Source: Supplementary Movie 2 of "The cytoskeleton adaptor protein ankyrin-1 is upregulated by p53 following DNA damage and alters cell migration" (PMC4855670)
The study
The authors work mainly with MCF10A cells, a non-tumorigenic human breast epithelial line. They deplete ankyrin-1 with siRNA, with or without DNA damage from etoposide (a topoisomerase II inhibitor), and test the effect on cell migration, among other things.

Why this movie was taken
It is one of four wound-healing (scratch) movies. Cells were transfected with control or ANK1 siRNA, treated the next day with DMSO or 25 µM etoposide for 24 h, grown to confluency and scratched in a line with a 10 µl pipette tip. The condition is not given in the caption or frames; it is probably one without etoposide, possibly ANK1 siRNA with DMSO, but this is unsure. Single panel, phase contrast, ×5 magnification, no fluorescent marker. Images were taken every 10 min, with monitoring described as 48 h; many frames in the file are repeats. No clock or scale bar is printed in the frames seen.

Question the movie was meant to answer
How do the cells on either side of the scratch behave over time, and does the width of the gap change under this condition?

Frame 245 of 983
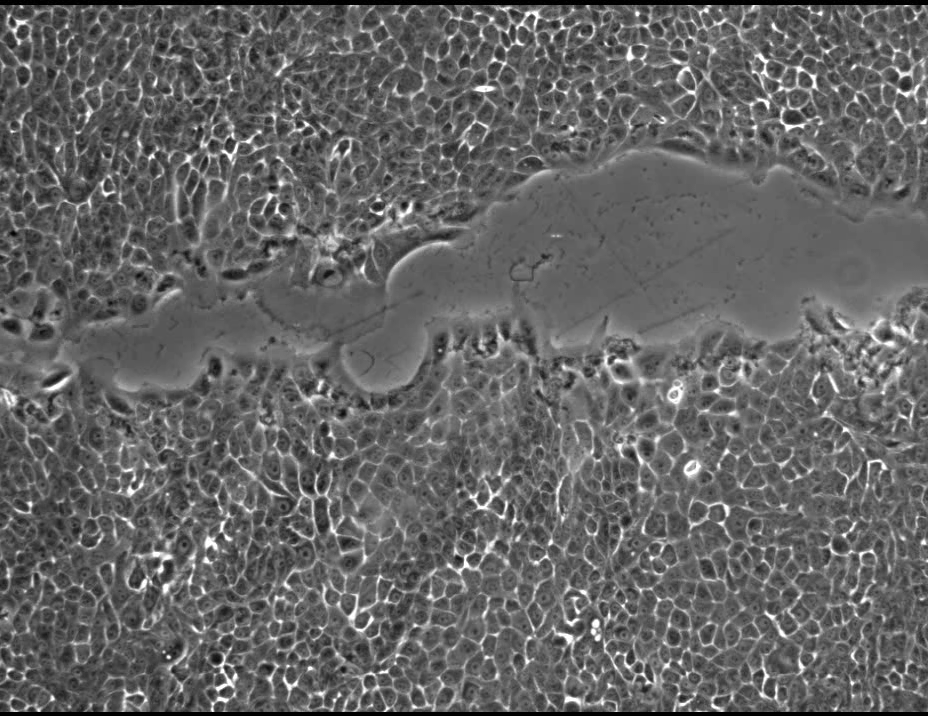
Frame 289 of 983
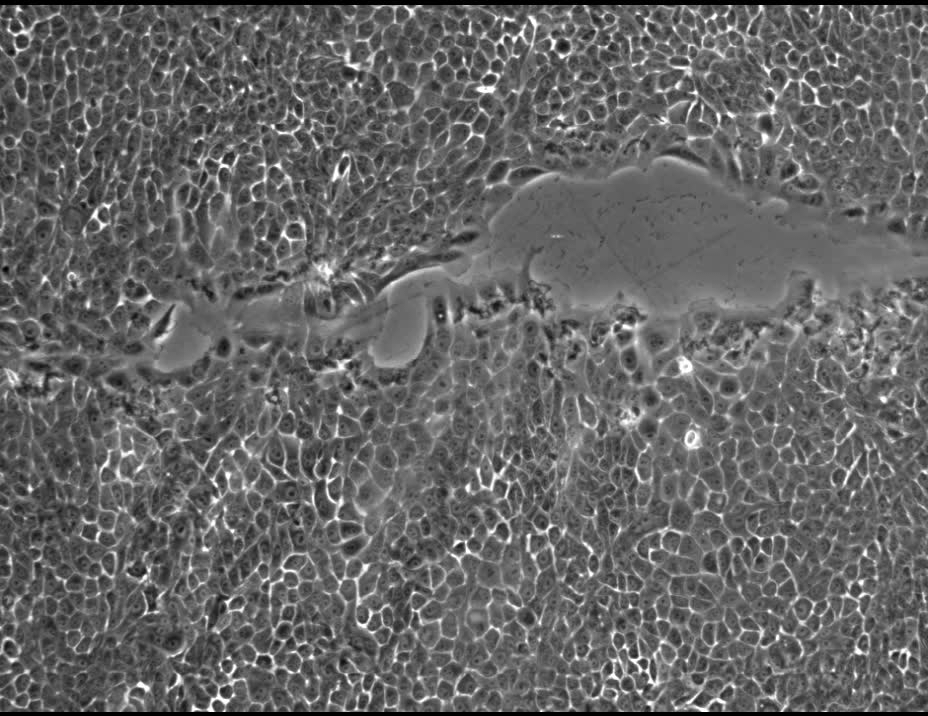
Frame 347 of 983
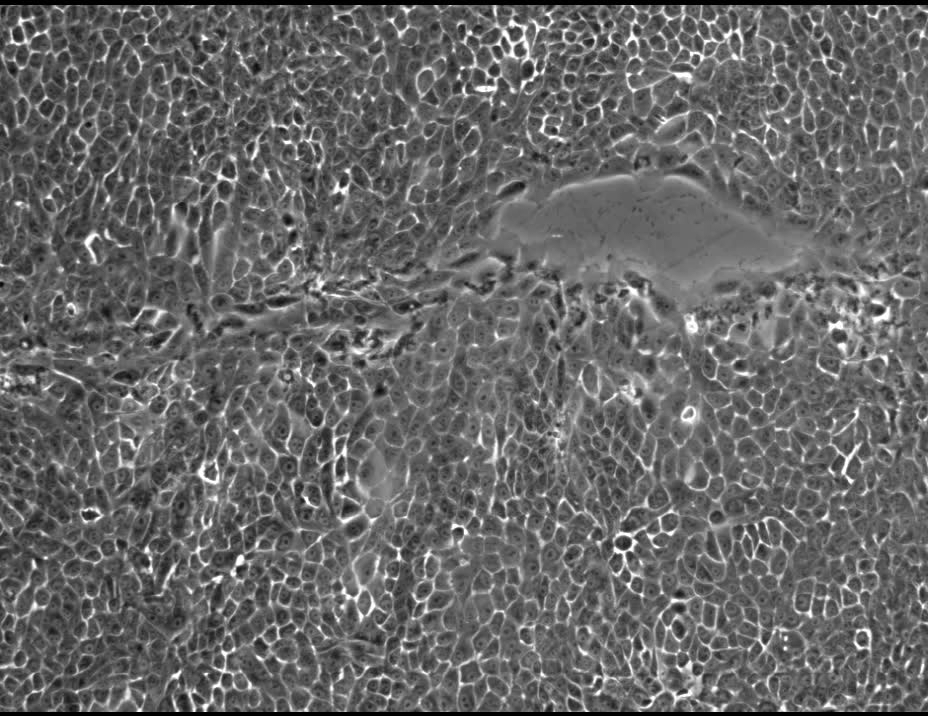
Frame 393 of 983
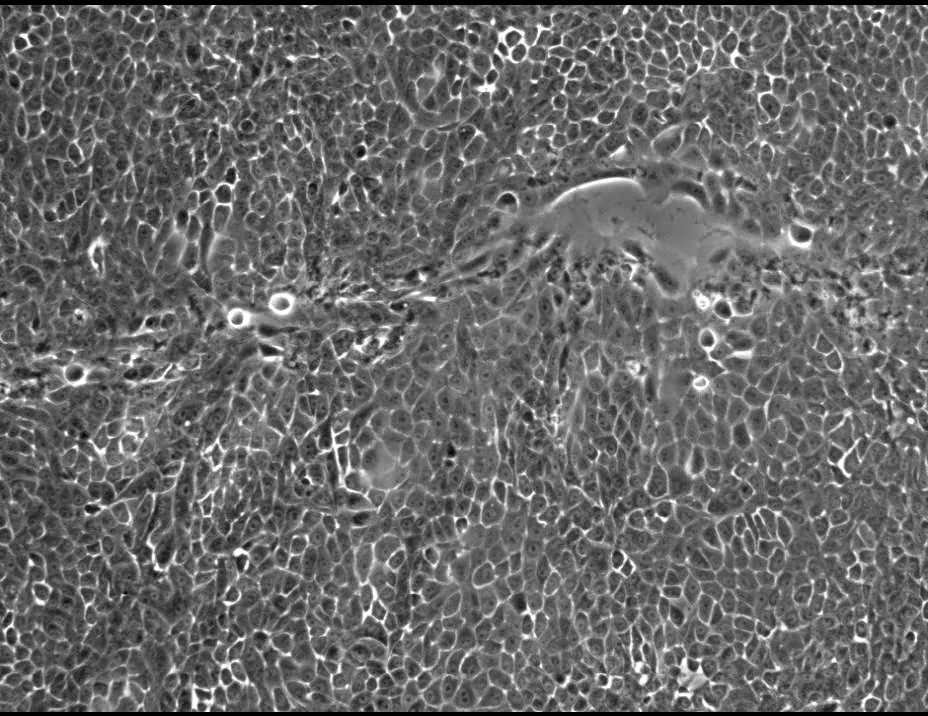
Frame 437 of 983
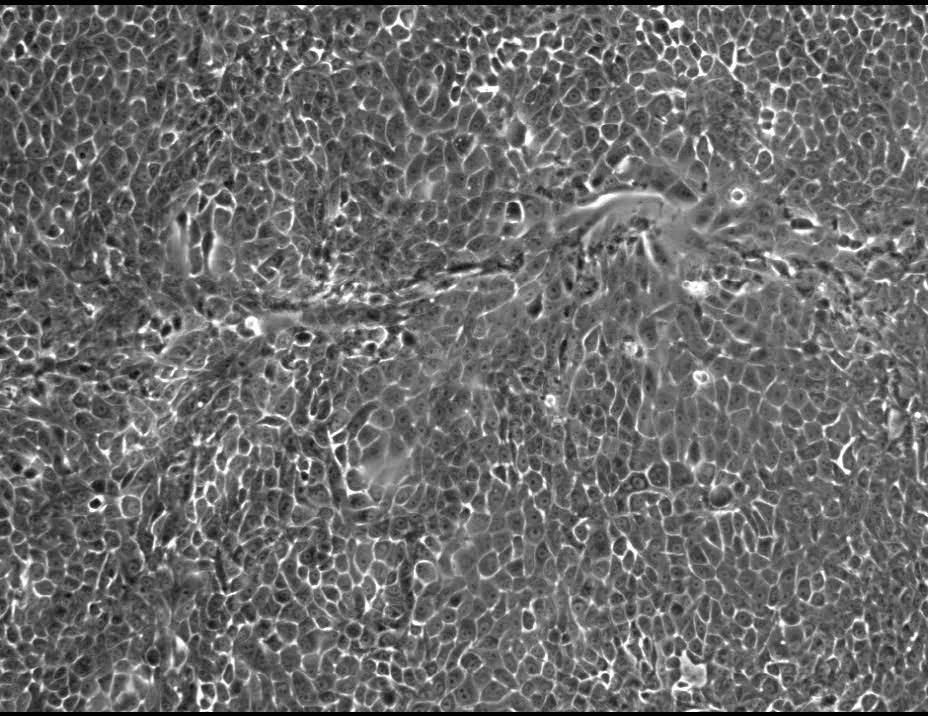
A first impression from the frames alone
Cell rounding seems to follow sealing along the seam, like a delayed wave triggered by contact. Seen: bright rounded cells do not appear evenly over the sheet. A bright pair sits at the left end as the fronts first meet (about frame 253). Rounded cells then appear in the left seam (393), at the right end after that end has zipped (393-421), and at the closure point just after it seals (477-534). Several later became close pairs, which fits division. Inference: contact between sheets, or the load change when a free edge disappears, may release stretched cells held before mitosis, so that mitosis tracks the zipper. Established: stretch and relief from crowding can each promote cycling in epithelia. The delay looks like one to several hours but varies and was not measured, and edge cells may simply be a cohort that re-entered the cycle after wounding.

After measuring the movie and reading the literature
More cell divisions along a healed scratch
In two movies of human breast cell sheets, hand-checked divisions along a healed scratch in the 12 hours after it closed were 1.7 and 1.9 times the number expected from the rest of the sheet (33 against 19.4, and 58 against 29.9), but the movies cannot show that the meeting of the two edges was the trigger.

First, what failed: these movies do not tell contact between the sheets apart from time since scratching, and the interior was not hand-checked as the seam was.

The rounded cells in the seam are largely real divisions. Two neighbours in the left seam round up and split together, and a third follows shortly after. Doublets appear at the last closure point two to three hours after it seals. But rounding is not confined to the seam. Mitotic cells in the crowded sheet are dark and thinly rimmed, so they escape the eye. One bright cell near the hole stayed round for nearly five hours, and some rounding beside the hole preceded sealing.

A classifier trained on labelled filmstrips mapped divisions across the sheets. In the hand-checked seam lane, the 12 h after local closure held 33 divisions against 19.4 expected from the interior in the main movie, and 58 against 29.9 in Movie 1. Unchecked counts at one threshold gave 2.7 and 3.5 times (sums), so checking reduced the effect. The edge deficit before closure is clear in Movie 1 (7 against 20.9) and weak in the main movie (7 against 11.8). There is no excess in the first two hours, and later bins dip to or below the interior rate. Cells near the edge are sparser by a crude proxy, so the excess per cell may be larger. The two etoposide-like movies could not be tested, and no undamaged open wound exists as a control.

The cause is untested. For a wound clock: in the main movie, columns closing at 14 h and at about 22 h were both active by 21-24 h, and in Movie 1 early and late columns peaked together. For contact: the early-closing third of the main movie was active around its own closure, and two of three cross-validation windows favoured contact. The direct comparison of closed and open edges at the same hour rests on 16 against 6 and 8 against 6 divisions, and its intervals span no effect.

I favour, at about even odds, a cohort of edge cells that divides little while migrating and re-enters division about 15 to 27 h after scratching. Fig. 5, the Methods passages and both supplementary documents report no seam divisions. The nearest opened paper shows suppression then a twofold burst around fly wounds at a time independent of wound size; MDCK sheets free to expand show a related burst. What remains new is the count on the seam of a human breast sheet, in two movies. Scratches of different widths with a cell-cycle reporter would decide the cause.

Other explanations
1. Contact/sealing triggers mitosis (first reader): 0.22. For: two of three cross-validation windows; early third of main active around its closure. Against: lags not constant; little or no excess in the first 2 h; some rounding beside the hole before it seals. The direct test, closed against open edges at the same hour (10-24 h), is inconclusive: 16 vs 6 divisions, ratio 1.54 (95% 0.66-12.4) in main; 8 vs 6, ratio 0.81 (0.02-4.4) in Movie 1.
2. Graded change in spreading, stretch or density as migration ends, without a contact gate: 0.18. For: lane density recovers while divisions rise. Against: correlation only; no force measurement.
3. Optical or detector bias makes the excess: 0.1. Rounding is brighter in the thin seam, which shaped the first impression. The detector also finds dark bulk mitoses, and hand-checking cut the excess to 1.7-1.9x. The bulk was not hand-checked and the lane used a lower threshold (0.3-0.38 vs 0.5). Some bright seam divisions are missed, such as the frame-393 pair, which would work the other way.
4. Death or extrusion: seen as long-lived round cells, but hand-checked strips were kept only when they looked like division.

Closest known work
Nearest: PMC11419669 (Turley 2024 eLife; passages opened). Same: around larger Drosophila pupal wing wounds divisions first fall, then burst to about twice background. Differs: fly in vivo; burst at 100 min for small and large wounds alike, which suggests a wound clock; begins several cells back from the edge, not on the seam.
PMC11449448 (Development 2024; passages opened): same system; burst towards the end of healing and after closure.
PMC7617330 (mechanical G2 checkpoint; passages opened): MDCK sheets freed to expand show a mitotic burst of G2-held cells; it cites wound-induced G0/G1 re-entry (Streichan 2014). Differs: follows expansion, not sealing.
PMC11947467 (crowding and cell cycle): search summary only, not opened.
Left as new: counts in a human breast epithelial sheet, placed on the seam line after closure. Eight searches found no such map, which is not proof of absence.

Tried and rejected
Bright-ring template alone: not specific against cell borders. Dark-transient threshold alone: catches migrating edge cells; replaced by a random forest on labelled strips. Unchecked front counts: replaced by hand-checked ones. Automatic hole closure (~397) was too early; set to ~449 by eye. Contact versus clock: cross-validation split by window, matched-hour ratio inconclusive. Etoposide movies as non-closing control: too few divisions. Earlier wording of a two- to threefold (or two- to fourfold) excess lasting ~20 h: narrowed, because hand-checked counts give 1.7-1.9x over 12 h with dips. Not run: hand-checked bulk sample, second observer, lineage tracking.

